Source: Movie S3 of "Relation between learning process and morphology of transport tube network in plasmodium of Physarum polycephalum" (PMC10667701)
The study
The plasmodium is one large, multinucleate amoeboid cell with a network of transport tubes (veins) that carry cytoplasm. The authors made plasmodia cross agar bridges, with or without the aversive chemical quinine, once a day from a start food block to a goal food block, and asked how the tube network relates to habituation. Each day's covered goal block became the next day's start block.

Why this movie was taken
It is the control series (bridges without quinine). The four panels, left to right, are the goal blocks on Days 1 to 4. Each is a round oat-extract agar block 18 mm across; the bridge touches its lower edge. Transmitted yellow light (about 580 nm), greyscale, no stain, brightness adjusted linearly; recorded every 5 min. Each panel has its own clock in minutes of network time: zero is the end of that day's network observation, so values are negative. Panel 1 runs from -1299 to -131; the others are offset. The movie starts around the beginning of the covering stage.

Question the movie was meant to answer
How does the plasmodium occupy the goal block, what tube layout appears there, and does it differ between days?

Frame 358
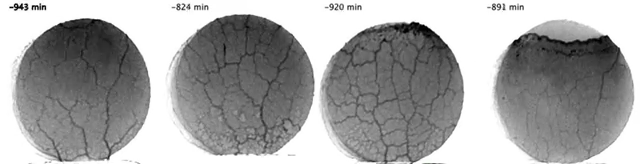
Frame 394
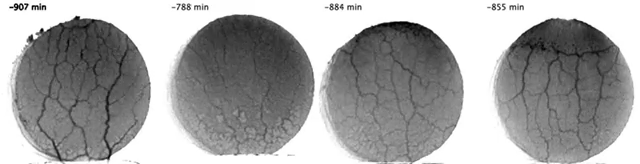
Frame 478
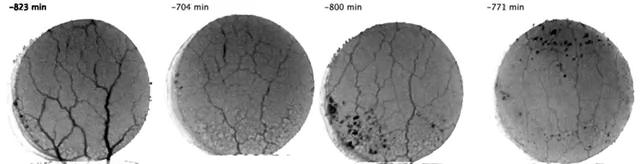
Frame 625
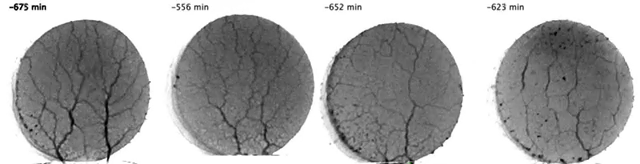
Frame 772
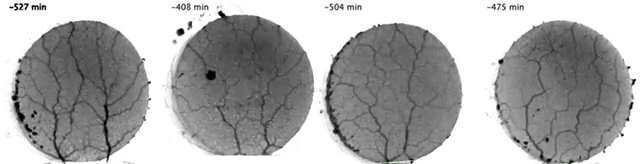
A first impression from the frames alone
A clump stays in one place for over 4 h, and a new main vein then runs through it. Frames: among the interior clumps on Day 4, one keeps the same position from about -781 to -515 while its neighbours dissolve. In frames 467-667 it has no stout vein through it, only short faint streaks. By frames 701-734 an oblique vein passes through the clump. The clump then shrinks to a speck on the vein, and roughly the same line becomes the left arm of the central fork, still present at the end. The notes treat clumps as transient storage that drains. Inference: a gelled deposit may act as a fixed anchor, or as a source whose slow release attracts flow and sets a future route.

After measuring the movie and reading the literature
Long-lived slime mould clump later crossed by vein
In one control slime mould a dark clump stayed in place for nearly five hours and a main vein later formed through it, but across the same panel clump sites were no likelier than random sites to lie on the final veins, so this single case may be chance.

The population test came out against the proposed clump effect, so that is said first. Of 36 interior clumps on Day 4 lasting at least an hour, 7 ended among the strongest fifth of vein sites (19%), against 17% of random points; of the 11 lasting two hours or more only the chosen clump did. Known vein points scored 80%, so the measure can see a vein. Among sites with no strong vein beforehand, 2 of 14 on Day 4 became vein sites against 2.3 expected, and 4 of 22 over all usable panels against 3.2.

The description itself is right for the one clump followed. A dense spot holds its place within 2-3 pixels from about frame 463 to 745, nearly five hours. It swells and drains, so a mark on the agar is unlikely. At 599-657 veins run on both sides and none stout through it. From about 665 an oblique vein passes through it, fades near 745-795, and returns until the end.

Whether the vein predates the clump needed care. At first its far half seemed to exist beforehand, ranking above 96% of random paths at 445-461. Splitting the path showed that this score comes from a nine-pixel stretch beside a neighbouring clump; the rest of the far half (0.05-0.51 over 437-459) and the near half (0.56-0.76) are not above chance. A short strand was there before, as zooms also show, but most of the route was not measurable. The near half then rose first, while the clump was present, and the far half last.

The best reading is ordinary remodelling whose route happened to cross this spot: about a fifth of sites would do so by chance, and this clump was picked after the fact. A local guiding role in this one case is not excluded. Clump sites do show raised vein signal for about an hour after clumps vanish, which residue, drainage or a brief effect could produce. Flow, composition and cause are untested. The quinine movie cannot settle it, with one usable clump, and a modest effect would be missed in one plasmodium.

The nearest opened paper reports that Physarum veins grow or vanish with flow and network architecture and that parallel veins compete. The source paper attributes its tree layout to reciprocal flow. Dark clumps are visible in its Figures 1, 3, 6 and 9 but are not discussed in the text or supplement read. What remains is a single descriptive case of modest interest.

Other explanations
1. Clump as a local anchor or source that helped route the vein (about 20%). For: most of the route is not above chance before the clump, the near half grows first while it persists, radiating streaks at 607-657. Against: no enrichment at other clumps.
2. Clump as a bead on a pre-existing strand that was later thickened (about 15%). For: in zooms at 441-463 a short strand descends from a neighbouring clump and the target appears near its end; the stretch at y 61-70 ranks 0.94-0.98 before the clump. Against: that stretch is beside another clump and may be its tail; the remaining far and near halves are at chance; the site itself is unremarkable before (0.64; 0.48-0.57). Day 4 clumps in general are only slightly more often on a vein beforehand (10 of 35 in the top fifth).
3. Debris, drift or codec artefact (under 5%). Against: the clump appears, swells and vanishes; drift correction leaves the target at 0.83-0.92.

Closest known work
Nearest opened: PMC10234634 (passages). Same: veins grow or vanish with flow, pressure and network architecture; dangling ends either grow or vanish; parallel veins compete. Differs: formed networks with measured flow, no clumps in the passages read. What is left as new is one description of a long-lived clump later crossed by a vein, without evidence of a causal role.
PMC8789834 (passages opened): mesh first, paths reinforced later; no clumps in the passages read.
PMC10667701 (source, opened): tree layout attributed to flow.
PMC3565737 and PMC7810851 (abstracts only): current-reinforced path selection; network organisation on different substrates.

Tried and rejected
My own first conclusion, that the far half of the route pre-existed, was dropped: once the stretch beside another clump is left out, the percentile falls from 0.96 to 0.27-0.51 at 445-459. The kymograph line at 430-540 lies in the same affected region. A first clump detector gave no output; a loose one picked up many vein junctions. The Day 1-3 and quinine sets (n=100, 47) score high on final veins (0.70-0.77) but as high or higher before the clump (0.78-0.85), so they cannot test the idea; 65 of 105 sites over all panels were already in the top fifth before. On Day 4 there is a significant excess shortly before (0.61, 0.64) and after (0.69, 0.70) clumps, absent by 120-180 min and at the end; clumps are not spatially independent. Searches for clumps or nodules in Physarum network formation found no matching paper.

